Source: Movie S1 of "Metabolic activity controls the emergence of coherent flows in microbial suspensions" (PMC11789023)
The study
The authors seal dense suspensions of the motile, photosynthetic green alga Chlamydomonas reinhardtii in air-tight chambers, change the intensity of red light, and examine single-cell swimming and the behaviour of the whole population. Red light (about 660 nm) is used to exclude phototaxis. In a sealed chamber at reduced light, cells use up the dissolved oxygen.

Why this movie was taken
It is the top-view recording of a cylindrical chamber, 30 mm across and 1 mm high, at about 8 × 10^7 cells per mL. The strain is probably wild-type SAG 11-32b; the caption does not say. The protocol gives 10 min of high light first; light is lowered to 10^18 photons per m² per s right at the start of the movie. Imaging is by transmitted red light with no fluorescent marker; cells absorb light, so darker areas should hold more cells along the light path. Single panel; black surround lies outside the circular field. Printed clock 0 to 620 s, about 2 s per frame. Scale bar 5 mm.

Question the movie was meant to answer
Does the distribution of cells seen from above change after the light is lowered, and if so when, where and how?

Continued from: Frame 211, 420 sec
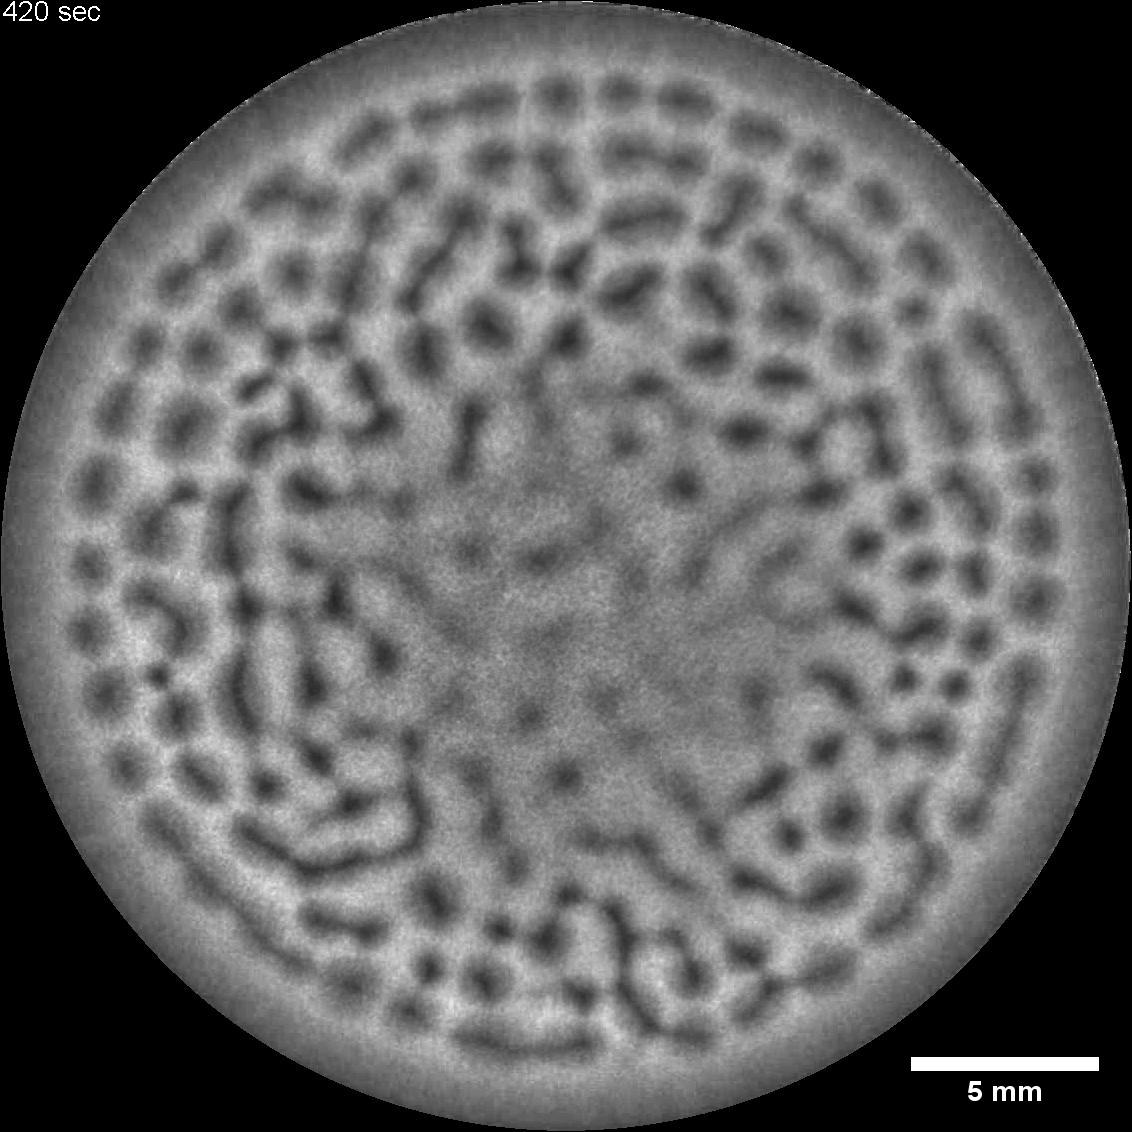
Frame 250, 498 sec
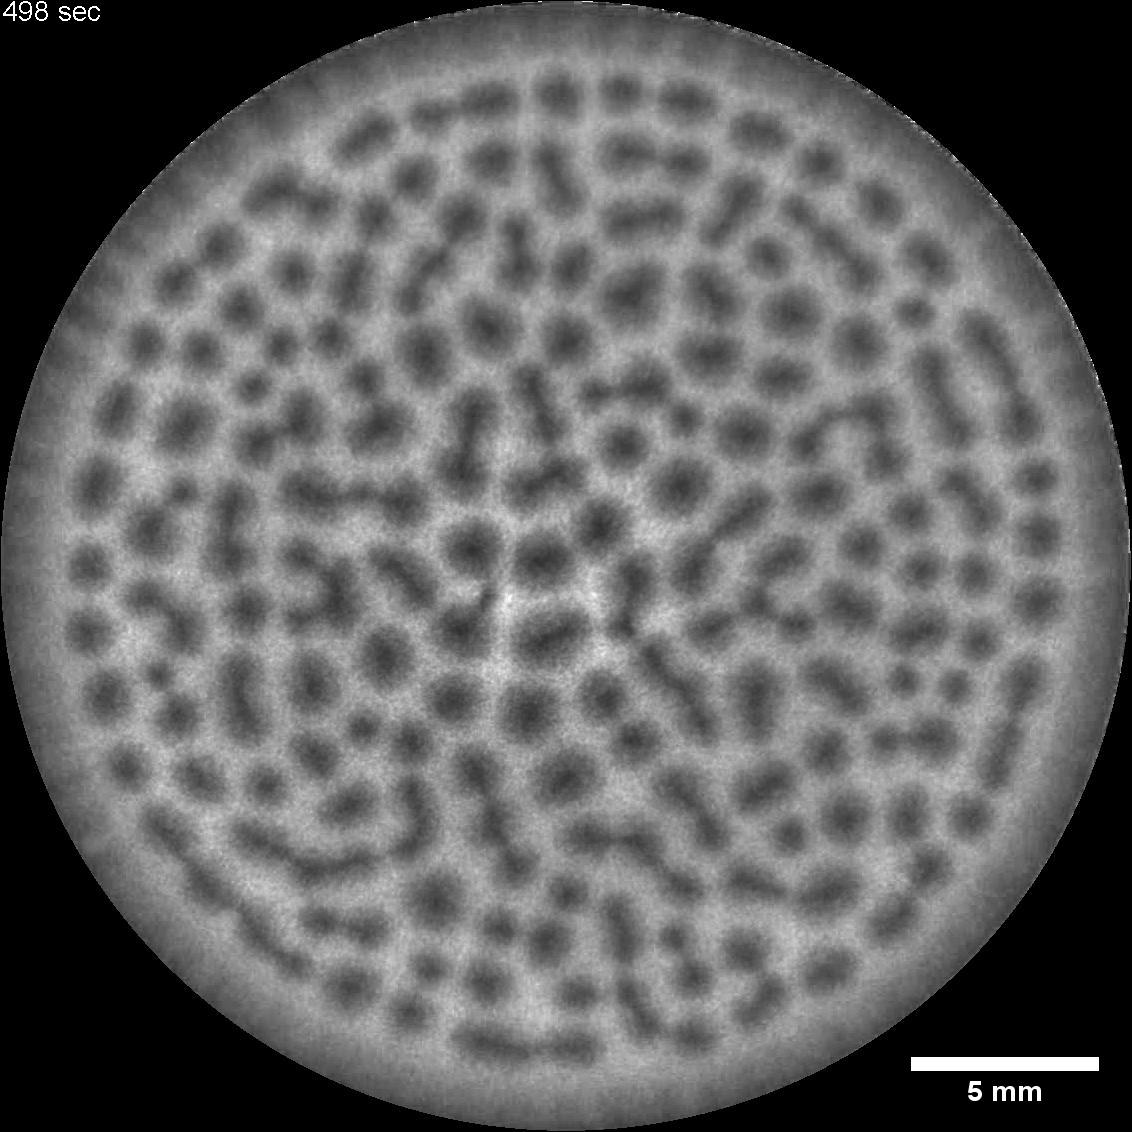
The instability has finished crossing the chamber, and the population now holds an almost fixed pattern. The central cells gather last: between 420 and about 446 s the faint spots and bands there darken where they were, and by about 460 s plumes fill the centre at the same 1.5 to 2 mm spacing. The central plumes then broaden and pale as the outer ones did, so each region seems to pass through the same sequence on its own delay. Some long bands pinch into separate clumps, but clumps already present at 460 s have hardly moved (typically under 0.1 mm) and none appear anew in the cleared zones.

A fixed pattern does not mean immobile cells. Freely swimming cells would probably blur unsupported millimetre-scale clumps within tens of seconds, so either the cells have nearly stopped or inflow keeps renewing the clumps. The study's side-view movie favours inflow: there, in a different chamber, columns that also hardly shift carry texture downward at about 60 µm per second while the paler zones between them rise at about 40 to 55. Here, steady circulation with plumes that spread near the floor is therefore the better reading, though depth, swimming and oxygen remain unseen from above.

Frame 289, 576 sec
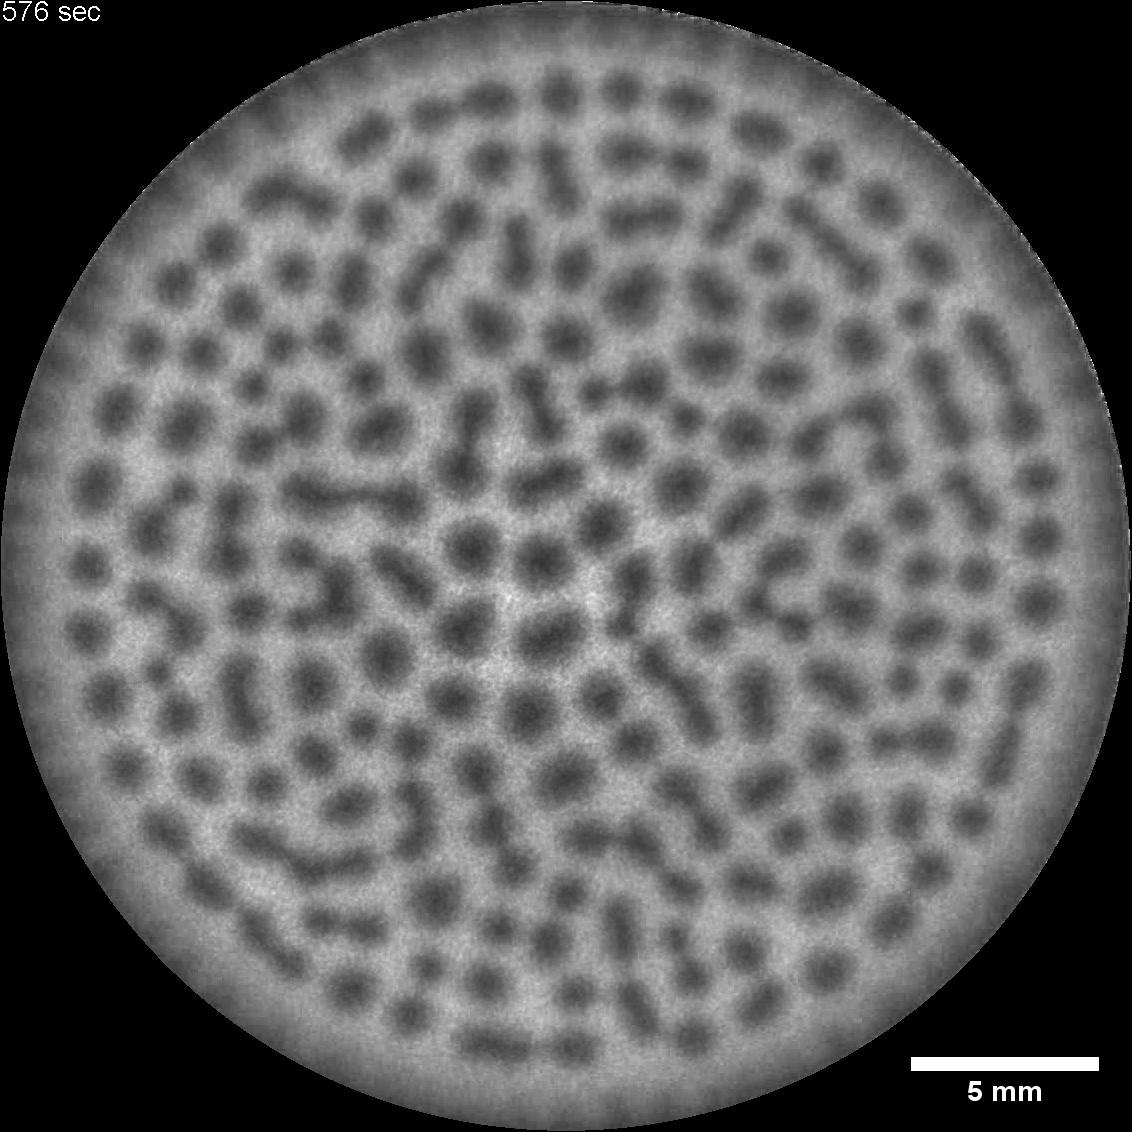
The population now holds a nearly steady pattern, and slow adjustment of its clumps suggests that flow is still renewing it. Almost every clump keeps its place and spacing, contrast no longer falls but holds or even rises by a percent or two, and cleared lanes stay open. Cells nevertheless still shift locally: over a dozen necks within bands thin or part, and the tail of one clump near the centre is drawn in and disappears, while no clump is lost and none appears in a lane. The small central clumps become rounder and smoother.

Immotile cells settled on the floor would hold a pattern, but would not readily pinch or round it. More probably, low oxygen has slowed swimming without stopping it: in sealed thin chambers of this alga, oxygen depletion left cells swimming at about 63 µm per second (PMC8633776). Cells would sink together in the clumps, then swim or be carried up between them, so steady bioconvection balances swimming's tendency to disperse them, as in the study's side view, where sinking columns and rising zones last for minutes. Dim-light photosynthesis or fermentation could supply the ATP. Vertical flow is not visible here.

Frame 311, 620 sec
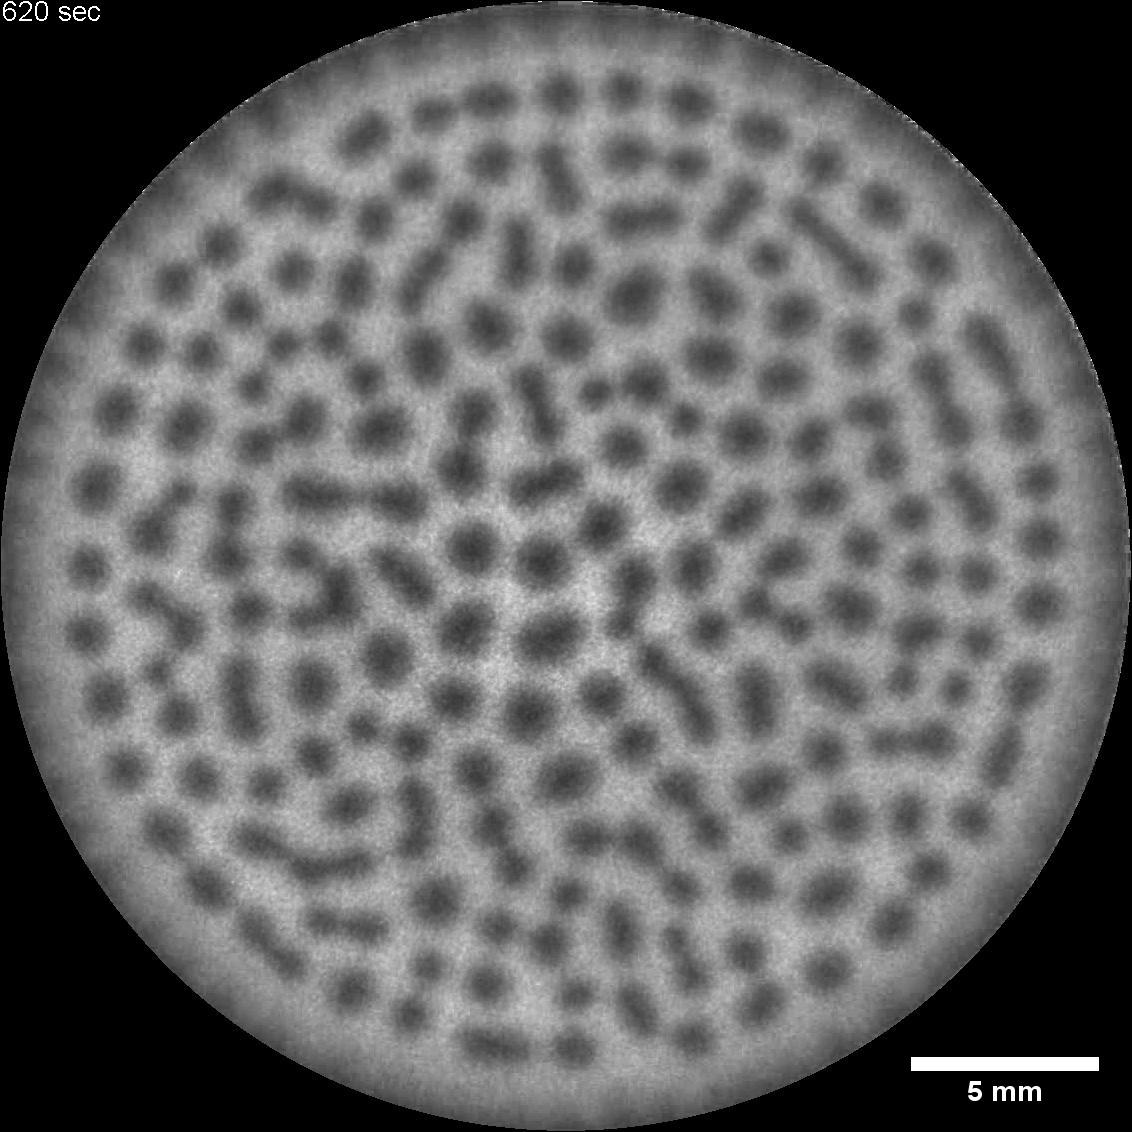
The population keeps its pattern to the end of the recording while clumps still adjust slowly in both directions. Cells leave some necks: the waist of a long dumbbell band near the centre pales, though its two lobes are still joined, and one arm of an arch-shaped band separates while the other thins. Cells also fill some gaps: a few close pairs of small clumps, on the lagging side and near its flanks, link up. Elsewhere clumps hold their places with little change in contrast, and none fade away or appear in the cleared lanes.

The balance between thinning necks and linking pairs fits separate downwellings that each draw in cells and compete with near neighbours. There is little sign of the progressive coarsening expected if slowed cells simply clustered; the dominant spacing stays near 1.9 mm. In a sealed thin chamber, where depth leaves no room for convection, oxygen-starved cells of this alga slowed but did not aggregate (PMC8633776). Sustained bioconvection by cells that still swim is therefore the best reading.

Seen from above, cells do redistribute after the light is lowered: about 216 to 220 s late, from the wall inward, filling the chamber by about 460 s. The delay suggests oxygen depletion, but oxygen, swimming speed and vertical flow would have to be measured separately.

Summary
*Chlamydomonas* cells produce oxygen by photosynthesis and respire it to make ATP, part of which drives flagellar beating. In a sealed, dense suspension, dimming the light probably tips this balance toward net oxygen consumption. Apart from a smooth centre-to-edge drift of about 3% with no clear cause, the population shows no pattern through at least 156 s. At about 216 to 220 s, cells thin out along one arc by the wall and a dense rim forms beside them. The rim encircles the chamber by about 272 s. A second ring follows from about 275 to 285 s and breaks into clumps, and by 384 s up to three rows have formed. Central clumps appear partly on their own, and the pattern fills the chamber by about 460 s. Clumps first broaden, then hold their places and contrast to 620 s while necks in bands thin and a few close pairs link. The best reading is sustained bioconvection: upward-swimming cells, denser than water, sink together in plumes and swim or are carried up between them. Slower swimming in low oxygen probably triggers it, but vertical flow, speed and oxygen were not seen from above. The study's side-view movie supports the flow: in a different chamber, stationary dark columns sink at about 60 µm per second and the zones between them rise.

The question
Yes, the distribution seen from above changes, and the movie answers when, where and how it looks clearly. The 0 and 156 s frames show no pattern. Change begins at about 216 to 220 s at one arc of the wall, advances inward as rows (384 s), and fills the chamber by about 460 s. By 498 s, cells occupy clumps and short bands 1.5 to 2 mm apart, separated by depleted lanes, and at 620 s most remain in place. The mechanism is answered only partly. The delay fits oxygen depletion: in thin sealed chambers of this alga, lack of oxygen slowed swimming from about 100 to 63 µm per second, while dim light with oxygen did not (PMC8633776). The pattern fits bioconvection. But this view measures neither, and without a constant-light control it cannot prove that dimming was the cause. The delay is also not a fixed number: in the side-view movie, at a brighter low light and unstated density, cells near the end walls rearrange within about 20 s.

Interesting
1. The pattern starts at one arc, while the opposite side lags by tens of seconds. Slight tilt, uneven light or uneven oxygen could set which cells respond first. The asymmetry is clear but its cause is not. Rotating the chamber independently of the lamp and mapping oxygen with a sensor foil would separate these.

2. Central clumps emerge ahead of the advancing rows, so the suspension probably becomes unstable everywhere, with the wall only giving a head start. The side-view chamber also overturns first at both ends. I am moderately confident. Changing chamber diameter or wall shape should shift the rows but not the central onset.

3. Clumps stay put and keep their spacing while necks thin and some close pairs link, which suggests that inflow maintains them and argues against simple coarsening of slowed cells. I am fairly sure of these changes, less of the cause. The side view has a similar spacing, about 1.8 mm, in a chamber roughly 2 mm tall, so spacing may not simply follow depth; varying depth alone would test this. Tracer beads and single-cell tracking would reveal circulation and motility. Restoring bright light, or blocking respiration, would test metabolic control.

